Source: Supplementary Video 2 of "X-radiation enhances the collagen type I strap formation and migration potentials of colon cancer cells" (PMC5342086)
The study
The authors irradiate human colon cancer cell lines (5 Gy X-rays, evaluated 5 days later) or sham-treat them, and examine how the cells behave on collagen type I, including whether they pull collagen fibres into aligned bundles ("straps").

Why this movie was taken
To follow individual cells and the collagen around them over time. It shows 5 Gy X-radiated HCT116 p53+/+ cells (normal p53) seeded on top of a collagen type I matrix. Single-panel phase contrast, 10X objective, no fluorescent marker. Filming began 30 min after seeding, at 37°C and 5% CO2, and lasted 15 h. Images were acquired every 120 s, but this file has only 36 frames, so it appears subsampled (about 25 min per frame if it spans 15 h). No clock or scale bar is visible.

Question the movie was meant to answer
How do irradiated cells behave on the collagen matrix over 15 h, and does the matrix around them change?

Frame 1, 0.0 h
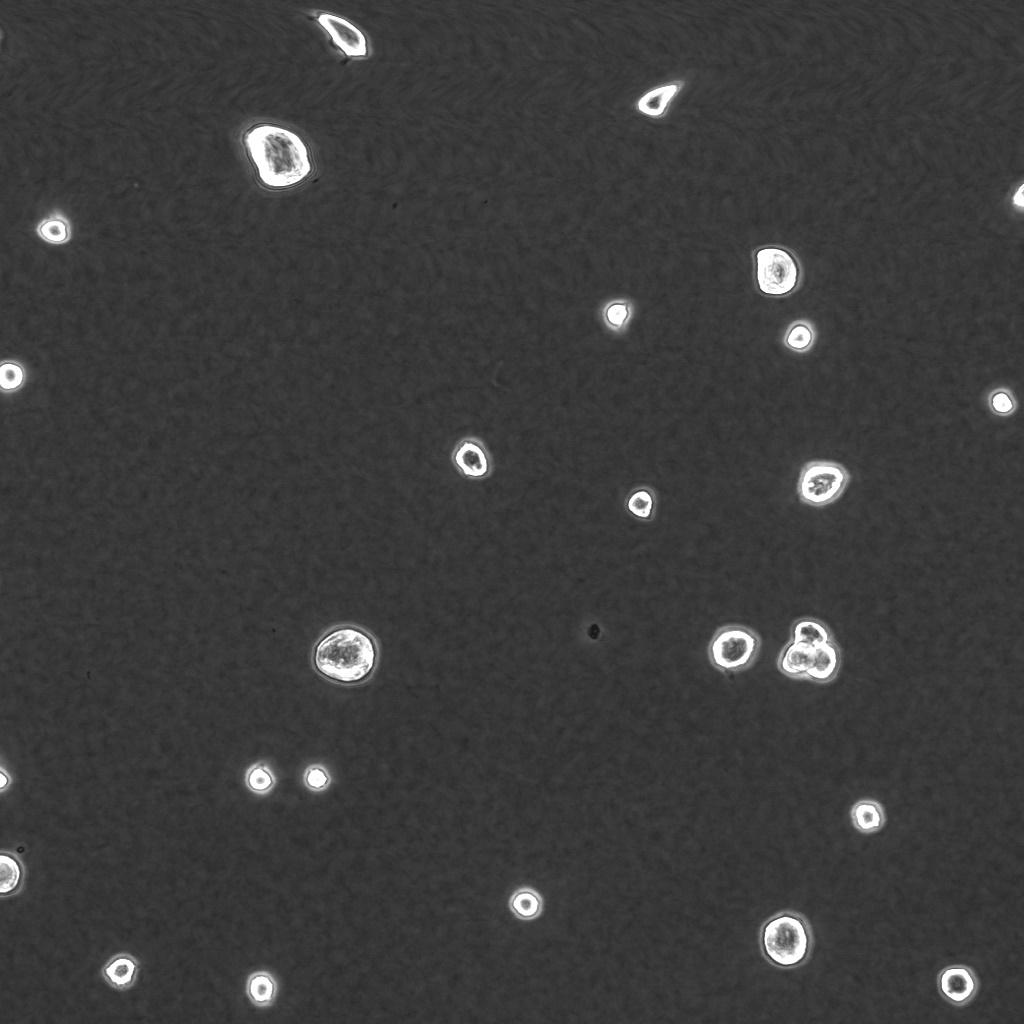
The system is a colon cancer cell and the collagen I network beneath it, which can act on each other mechanically. Epithelial cells typically grip collagen through integrins such as α2β1, link those adhesions to actin, and pull with myosin II. If the traction is strong and sustained, fibres are drawn in and aligned into straps, which can in turn guide cell spreading and movement. These HCT116 cells carry normal p53 and received 5 Gy. From other work, p53 and p21 would hold many of them out of division while they keep growing, and some become polyploid. The movie asks whether such cells still attach, move and remodel the matrix.

About half an hour after seeding, the cells are at an early stage of adhesion. Most remain rounded and thick, hence their bright phase halos, although two near the top of the field are already drawn out to a point, suggesting that they have begun to polarise. Cell size varies widely, with the largest several times the area of the smallest; the giants are probably arrested, enlarged survivors, but phase contrast cannot show DNA content. Most cells sit singly, apart from one cluster of about three. The collagen looks uniform, with no straps between cells, so this is the baseline before visible remodelling.

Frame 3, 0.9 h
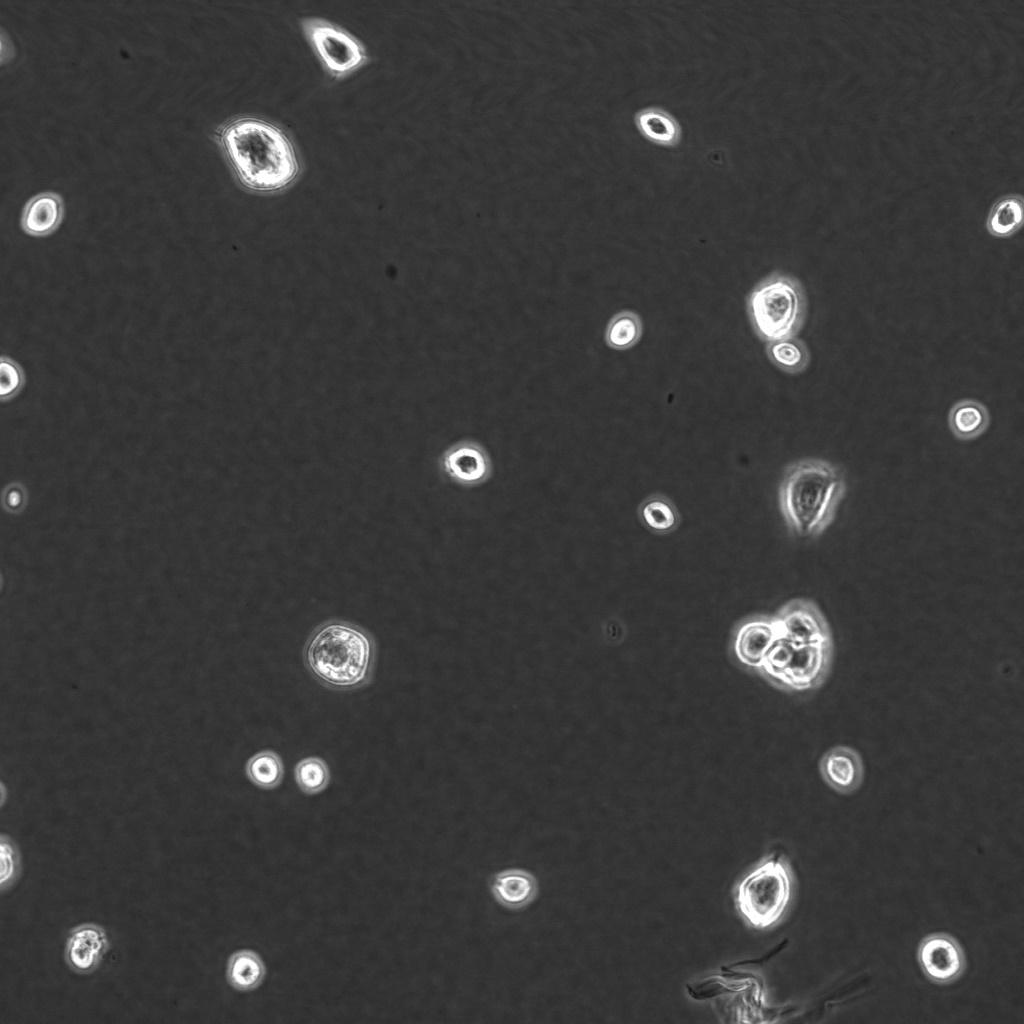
The cells are moving from initial attachment to spreading. Halos soften and flat rims appear around many cells, as expected when integrin adhesions hold and actin pushes the edge outward, although a focus shift may add to this. The large cell above the cluster flattens most. The spherical giant barely widens, so spreading is uneven. One of the two pointed cells has become oval, so that early polarity was not stable. A small round cell at the lower left turns into a two-lobed body by 0.9 h, which may be a division, although overlap or simple deformation would look similar.

By 0.4 h a single cell had joined the trio, and by 0.9 h a large cell touched its small neighbour. The cells converge across the field: those at the top move down and those at the bottom move up, shortening distances by roughly 3%, most clearly around the cluster. That hints that the collagen is being drawn in and carrying cells along, probably by myosin II traction, but crawling or gel settling could also explain it. No straps link cells. The tangled fibres near the elongated large cell appear abruptly and could be a matrix fold or drifting debris.

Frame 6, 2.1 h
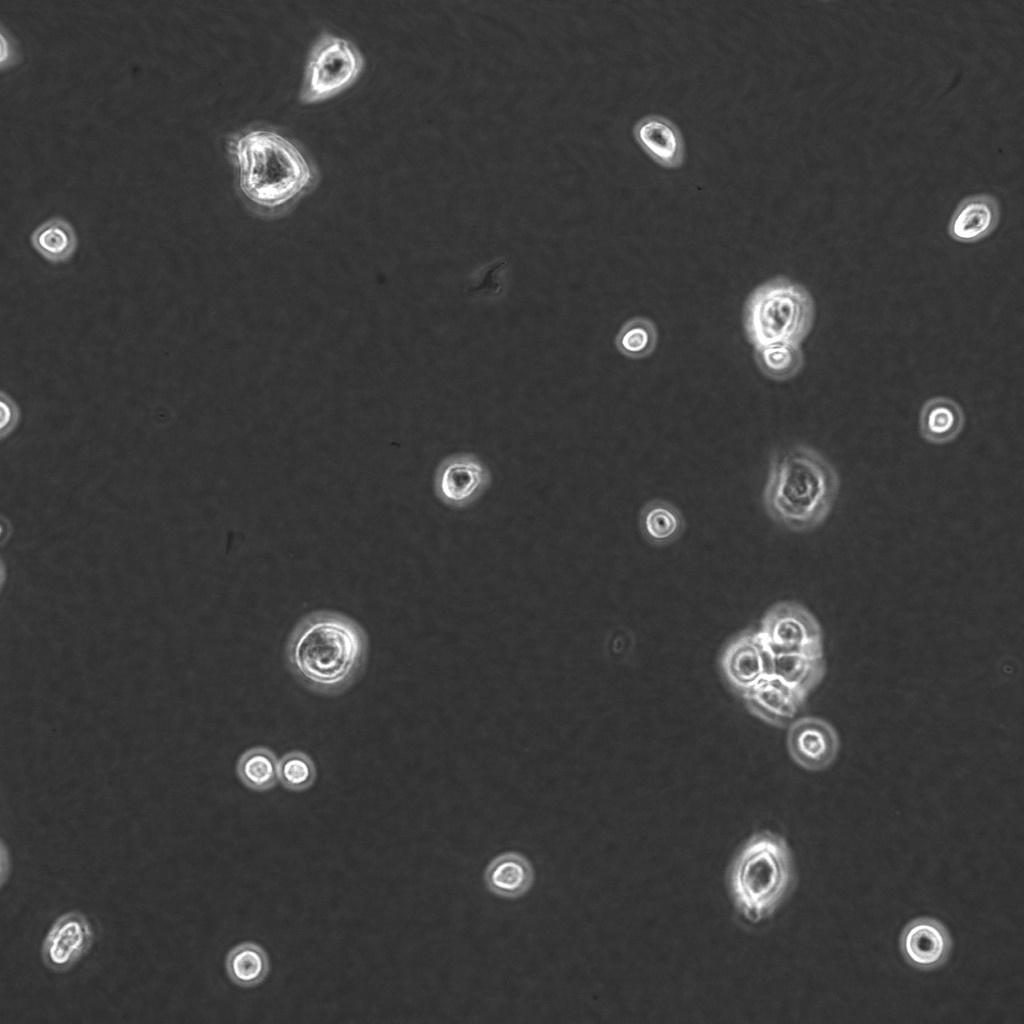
Adhesion is becoming firmer and contacts more numerous. Flat rims now surround many cells, and the spherical giant, which barely spread earlier, has begun to widen, so its large size slows spreading but does not prevent it. The cluster flattens enough to show four distinct cell bodies, probably because adhesion to collagen increasingly competes with cell–cell adhesion; I see no division. Polarity stays unstable: the pointed cell near the top redirects its tip, and the elongated large cell rounds up before tapering again.

Cells right of, above and below the cluster keep shifting inward. One cell reaches the cluster's lower edge, and the two small neighbours meet by 2.1 h. This sustained convergence strengthens the case for contraction of the collagen, but crawling remains possible, especially as the spherical giant and another cell on the left move away. No straps are visible. The tangled fibres vanished by 1.3 h, which favours drifting debris over a matrix fold.

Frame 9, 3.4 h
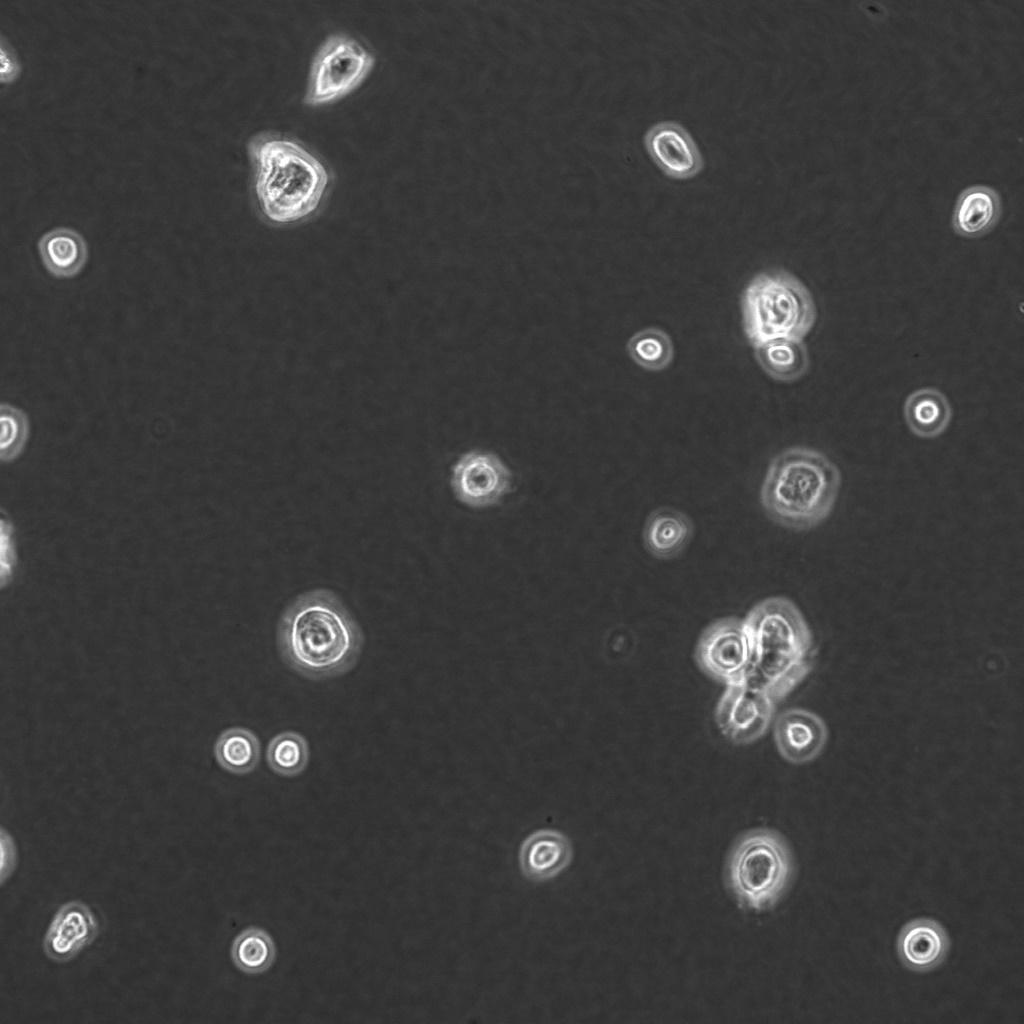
Adhesion and protrusion are now starting to loosen the cell contacts. In the cluster, the lower cell stretches out and extends away from its neighbours while the left cell shifts outward, probably because traction on collagen is beginning to outweigh cadherin adhesion. The two right-hand cells lose their clear boundary, perhaps by flattening over each other; fusion cannot be inferred. The small neighbours also part, so their meeting was temporary.

Movement differs between cells. One cell left of the elongated large cell does little until 3.0 h, then becomes oval and advances toward the cluster, which looks like active crawling. The central single cell develops a ragged rim of short protrusions without choosing a direction, and the elongated large cell rounds up again.

Many cells still drift inward from the top, left and right, consistent with gel contraction, but the giant and the small pair move away. The strap-like band at 2.6 h had vanished by 3.0 h, too briefly for a stable collagen strap; floating debris is more likely.

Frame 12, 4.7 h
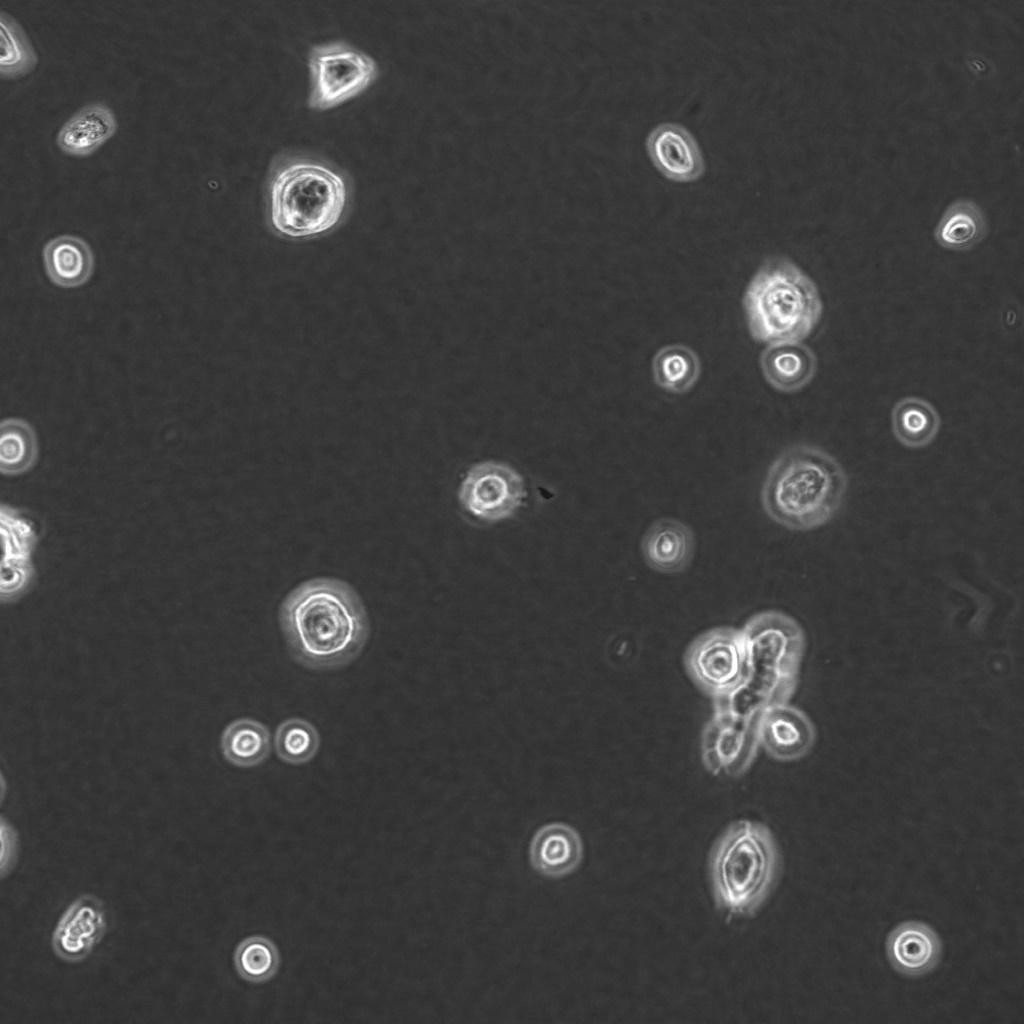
Traction and adhesion are now reshaping the large cells and the cluster. The elongated large cell, which kept rounding up, draws into a two-pointed spindle by 4.3 h and holds it, perhaps because adhesions at opposite ends now bear steady tension. The cluster's lower cell keeps stretching away without detaching, while the neighbour to its right meets it by 3.9 h, so cell–cell contacts are being rearranged rather than simply lost.

Polarity elsewhere remains short-lived. The cell I read as crawling was round again by 3.9 h and barely advanced afterwards. The pointed cell near the top spreads a broad edge instead, and a granular cell enters at the upper left so fast that it may be only loosely attached.

Round, unpolarised cells on both sides still edge inward, which favours carriage by contracting collagen, though the giant and small pair shift mainly upward. The faint wavy line on the right links no cells, so I see no straps.

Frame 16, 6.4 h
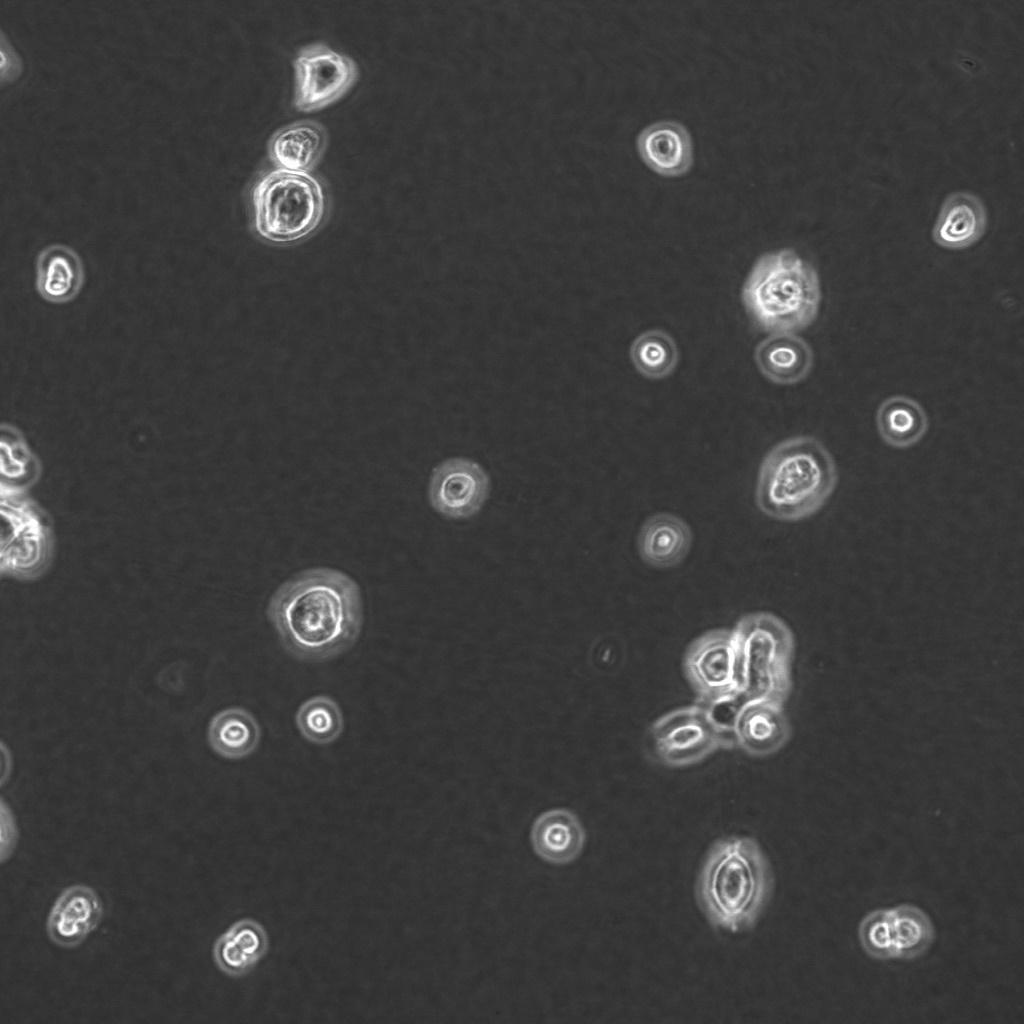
Some irradiated cells are probably still dividing. The solitary cell at the lower right becomes two apposed bodies by 5.1 h, and another near the bottom does so by 5.6 h with a straight boundary between them, with no neighbour close enough to have joined either. Cytokinesis fits within one sampling step. These may be small cells that escaped or recovered from p53/p21 arrest; none of the giants divides. A cell at the left edge also becomes two-lobed, and the small cell at the upper left turns lobed at 6.4 h, though deformation could explain either.

The granular cell travels several cell lengths to the pointed cell, then turns down to the large cell, touching it by 6.0 h. Its tapering and turning make active, perhaps amoeboid, crawling likelier than the loose attachment I suggested.

In the cluster, the lower cell swings outward while a dark, flattened cell body fills the space it leaves and keeps it joined to the others. The spindle rounds at 5.6 h before tapering again, so its shape was not stably held. Cells on both sides now shift mostly leftward together, and the inward movement of the earlier hours has almost stopped. Any contraction of the gel has therefore slowed, and shared drift now dominates. No straps are visible.

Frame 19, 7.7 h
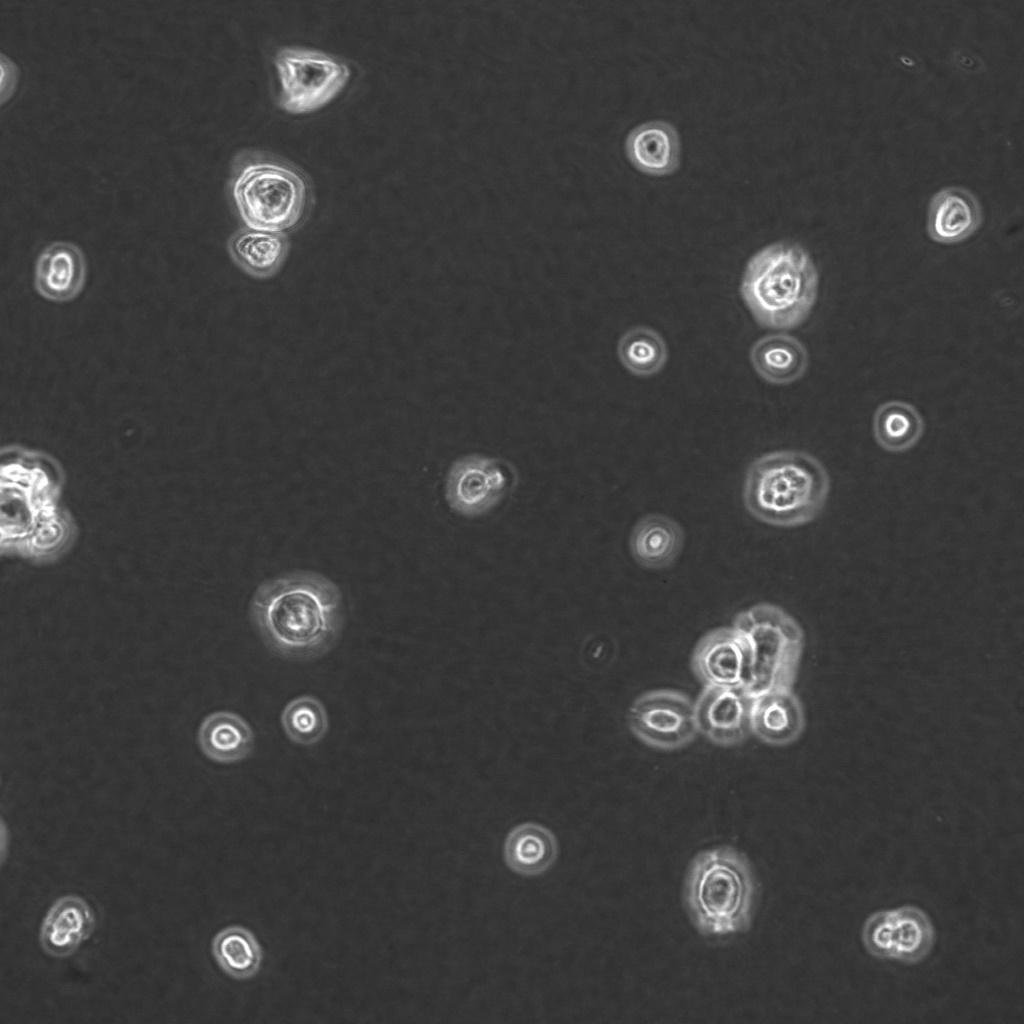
The first sign of aligned matrix appears between the elongated large cell and the cluster. By 6.9 h several faint parallel lines run from the spindle's tip toward the cluster, along its axis, and they remain at 7.7 h. This is what collagen fibres drawn taut between two pulling partners would look like, and in breast epithelial cultures alignment also becomes measurable about 7 h after seeding [PMC3972096]; thin cell processes or retraction fibres could look similar.

The granular cell slides around the large cell from its upper side to its lower left by 6.9 h, then creeps directly beneath it. This fits fast amoeboid movement with weak, renewable attachments, as in a leukocyte, though its identity is unknown.

The bottom pair becomes one oval by 7.3 h, and the upper-left cell shows two bodies at 6.9-7.3 h, then a waisted outline. Failed cytokinesis is possible, but sham-treated daughters also merge into one outline before parting, so this does not argue against division. The left-edge two-lobed cell meets a large multicellular clump there.

In the cluster, the dark flattened cell rounds up as a fifth body by 7.3 h. Four cells plus the neighbour that joined make five, so no division is needed. The central cell gains a bright knob, perhaps a bleb.

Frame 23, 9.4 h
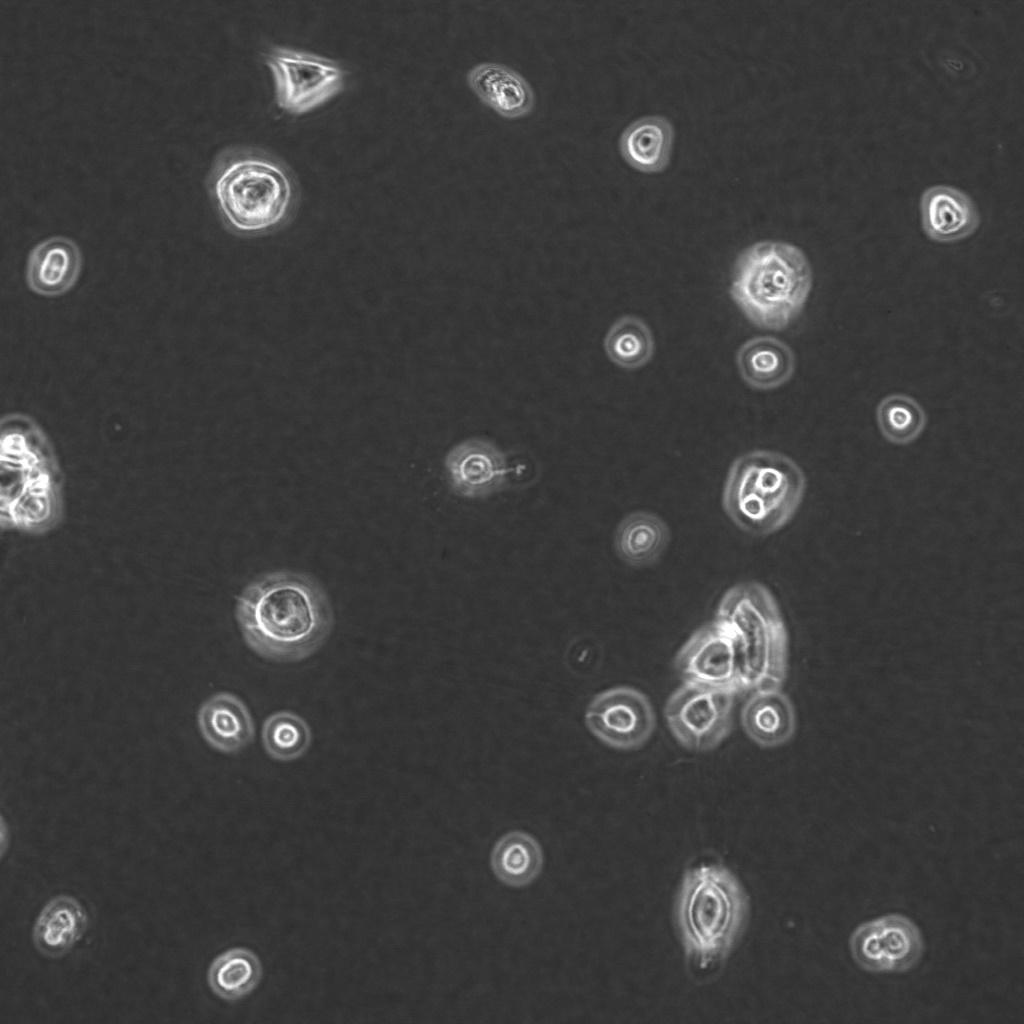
Adhesion and contractile tension now break one cluster contact while stretching other cells. The middle lower cell swings away from the small right-hand cell and by 8.6 h is drawn out beside the lower-left cell. By 9.0 h that contact has parted, leaving the middle cell pointed before it becomes angular, probably because traction on collagen exceeded cadherin adhesion.

The granular cell leaves the large cell after 8.6 h and covers several body lengths by 9.0 h, turning again afterwards, which supports fast amoeboid crawling with weak adhesion.

The elongated large cell forms a spindle again, and the faint parallel lines beyond its tip persist through every frame, crossing much of the space to the cluster. That persistence favours fibres under sustained pull, an incipient strap, over passing debris, although retraction fibres remain possible. The pointed cell has three sharp corners, as expected under tension between anchored points. The central cell's knob draws out into a thread, perhaps a tether.

The large cell above the cluster, which held several small rounded compartments at 7.7-8.1 h, resolves two large bright bodies within one outline. Several small bodies giving way to two fits merging vacuoles; nuclei or engulfed cells are possible, and late division is less likely.

